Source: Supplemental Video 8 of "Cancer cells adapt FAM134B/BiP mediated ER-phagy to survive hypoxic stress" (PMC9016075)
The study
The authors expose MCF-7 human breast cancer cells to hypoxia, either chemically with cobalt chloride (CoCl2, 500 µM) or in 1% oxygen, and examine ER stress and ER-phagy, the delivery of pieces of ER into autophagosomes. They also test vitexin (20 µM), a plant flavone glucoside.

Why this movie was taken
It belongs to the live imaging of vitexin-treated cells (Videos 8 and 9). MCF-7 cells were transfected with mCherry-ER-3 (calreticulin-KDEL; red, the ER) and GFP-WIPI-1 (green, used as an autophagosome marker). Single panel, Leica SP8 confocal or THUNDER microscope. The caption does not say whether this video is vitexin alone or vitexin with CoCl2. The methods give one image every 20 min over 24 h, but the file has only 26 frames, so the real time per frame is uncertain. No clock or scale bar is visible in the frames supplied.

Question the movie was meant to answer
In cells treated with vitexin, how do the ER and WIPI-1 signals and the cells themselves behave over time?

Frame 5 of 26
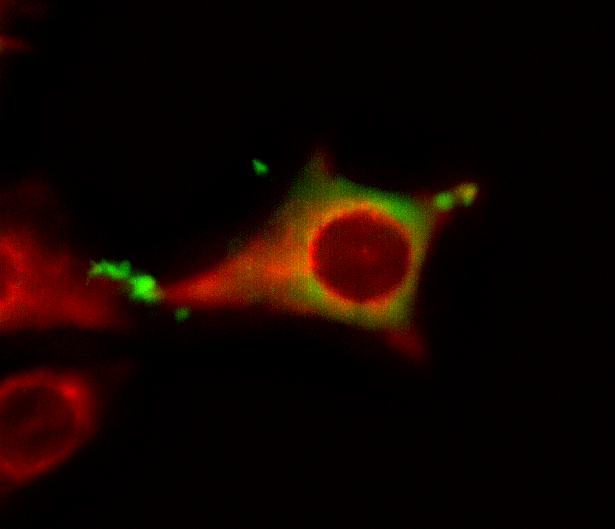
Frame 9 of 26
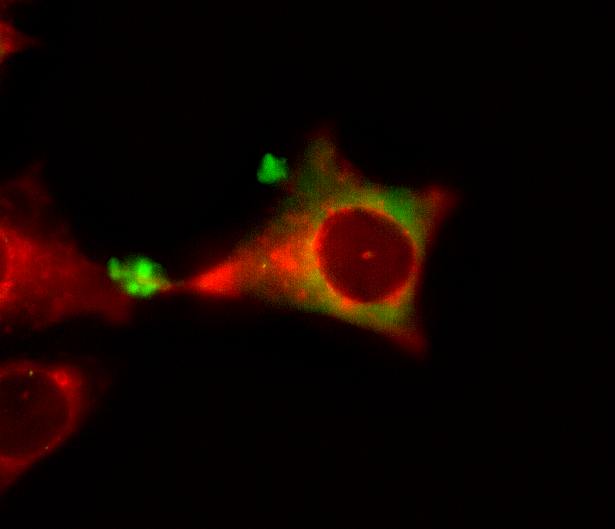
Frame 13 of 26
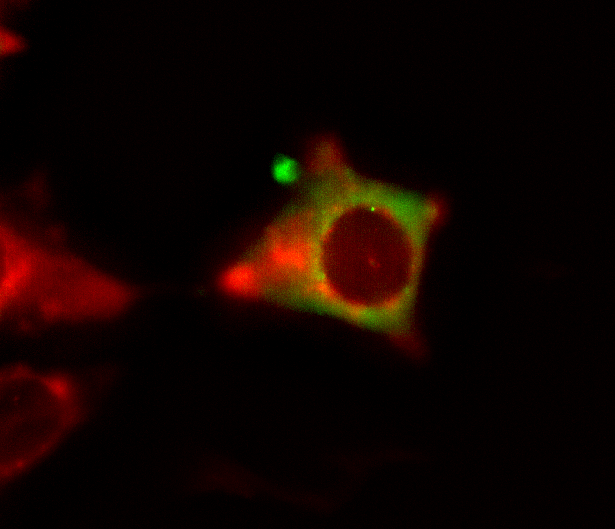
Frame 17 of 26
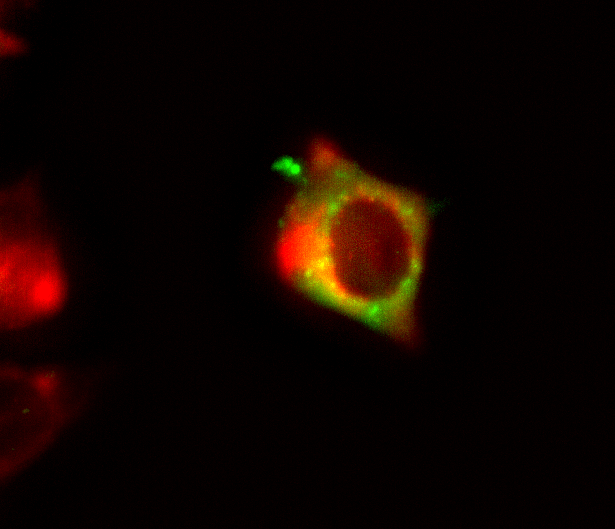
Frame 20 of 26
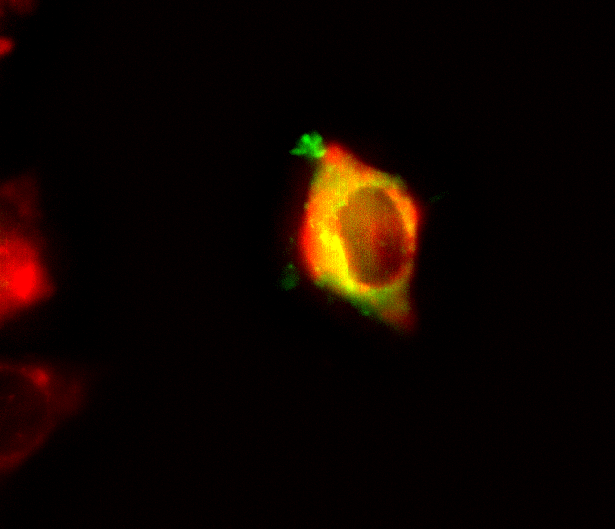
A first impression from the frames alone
WIPI-1 may be enriched in ruffles rather than simply carried there with cytosol. The frames show edge masses (frames 3-11) and late protrusions that hold little or no ER marker, and the early masses look brighter in WIPI-1 than the much thicker cell body. A thin ruffle filled only with cytosol would normally be dimmer than the body. The brightness therefore suggests either WIPI-1 bound to ruffle or macropinocytic membrane, or tightly stacked upright folds. WIPI-1 has been reported at the plasma membrane, but a stress-linked pool in ruffles would be an unexpected use of an autophagosome marker. If real, it would also confound WIPI-1 as an autophagy readout in contracting cells. Enrichment is my inference.

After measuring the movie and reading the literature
Bright WIPI-1 edge folds probably just hold cytosol
In one cell, early folds at the edge with little ER marker look up to about three times brighter in the WIPI-1 channel than the middle of the cell body, but their filled look and the clipped display fit thick pockets of plain cytosol better than WIPI-1 gathering on membrane, and the movie has no control that could decide.

Whether WIPI-1 is bound to these folds cannot be tested here: there is no free fluorescent protein, membrane dye, lipid-binding mutant or z-stack. What follows is one cell in one movie, with three others for comparison.

Seen: as the cell retracts, it throws up folds and lobes that carry GFP-WIPI-1 but little ER marker. The mass between the two cells is more than twice as bright as the body median in 9 of 10 frames, reaching about 2.8 times in frames 10-11, where a third of its pixels are saturated. A second mass above the cell, almost without red, reads 1.4-2.3 times. The late finger-like protrusions differ: their mean is below the body in 6 of 7 frames, though their brightest parts exceed it. The brightness argument therefore applies to the early masses only.

Three things weaken the step to membrane binding. The green black level is clipped; restoring the largest offset that the noise allows would cut 2.8 to about 1.6 (inference). The structures look filled: brightness climbs strongly inward in 9 of 9 mass-frames, though three dip slightly at the very core, and the late tail fits a filled cylinder better than a shell in 4 of 5 profiles. I had no real membrane shell as a positive control, and unresolved folded membrane could imitate this. Last, the premise of a thin ruffle is doubtful, since by frames 9-11 the mass is a cluster of round lobes.

Comparison: Video 5, cited for hypoxic cells without mention of vitexin, shows similar folds beside spread cells in 18 of 26 frames. Of 34 object-frames, 28 are at or below 1.3 times the body and six reach 1.3-1.8, which goes against simple dilution. Video 9 rounds up with only a small piece or two, and Video 6 shows none at its edge. A ratio above two is thus found in 1 of 4 movies. Edge and body totals are opposed in level (r=-0.82) but not significantly in change (p=0.23), and fit either reading.

I judge cytosol-filled ruffles or blebs likeliest (about 65%) and membrane enrichment possible for the early masses (about 20%). The paper describes Videos 8-9 only as autophagosome accumulation and cell death; Figs 2 and 5 show no edge enrichment. A plasma-membrane WIPI-1 pool is already stated in print, and phosphoinositide-probe-rich ruffles are known. What would be new is WIPI-1 in ruffles, which is unproven. Either way, edge folds like these should not be counted as autophagosomes in these movies.

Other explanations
1. GFP-WIPI-1 bound to ruffle or macropinocytic membrane, about 20%. For: 2-2.8x in the early masses; WIPI-1 is stated to bind PtdIns(3)P at the plasma membrane on autophagy induction (PMC3399381); some Video 5 folds in frame 13 look ring-like; three small core dips. Against: no strong bright rim, late tail filled, ratio above 2 in 1 of 4 movies.
2. Display or processing alone (clipping; possible THUNDER background removal favouring small objects), about 10% as sole cause, likelier as a contributor. For: clipping is shown. Against: even the full upper-limit offset leaves about 1.6x; THUNDER processing is not documented for this movie.
3. Debris or a green extracellular aggregate, about 3%. Against: masses change shape each frame and the left one is joined by a red stalk.
4. Cleaved free GFP or another condensed cytosolic pool, about 2%; untested.

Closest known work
Nearest, PMC3399381 (passages opened): states that WIPI-1 binds PtdIns(3)P at the ER and plasma membrane when autophagy is induced. Same: a plasma-membrane WIPI-1 pool. Left as new, if real: concentration in ER-poor ruffles or blebs of a contracting cell.
PMC8355319 (passages opened): PI3K-product probe AktPH enriched throughout macropinocytic ruffles, diffuse after inhibition. Same: phosphoinositide probe in ruffles. Differs: macrophages, not WIPI-1, and it has a membrane marker, missing here.
PMC3543385 (opened): WIPI-1 phosphoinositide-binding sites; no ruffle passage found.
PMC9500159 (opened): review, WIPI1 in endosome traffic; no ruffle passage found.
PMC4493456 (opened): nothing relevant.
Abstracts only: PMC8590015 (PtdIns3P/PtdIns4P reader Phafin2 on new macropinosomes); PMC8854584 (hypoxia-induced macropinocytosis in liver cancer; might explain folds, not WIPI-1 in them); PMC3989058 (blebs driven by cytoplasmic pressure).

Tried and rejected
Mass balance as proof of cytosol transfer: levels anticorrelate but changes do not significantly, and recruitment predicts the same; rejected as decisive. Noise-based offset: upper limit only. Tail fits: blur was capped at 3 px and often sat at the cap; one of five profiles cannot separate the models. Rim-to-core test: no positive control on a real membrane shell. Video 5 objects were picked by intensity and colour thresholds, which cut off dim ones, and some lie near red neighbours. Bright bodies over the nucleus in Video 6 are a different structure, not a repeat. Late nuclear green was not pursued because shrinkage and haze confound it.

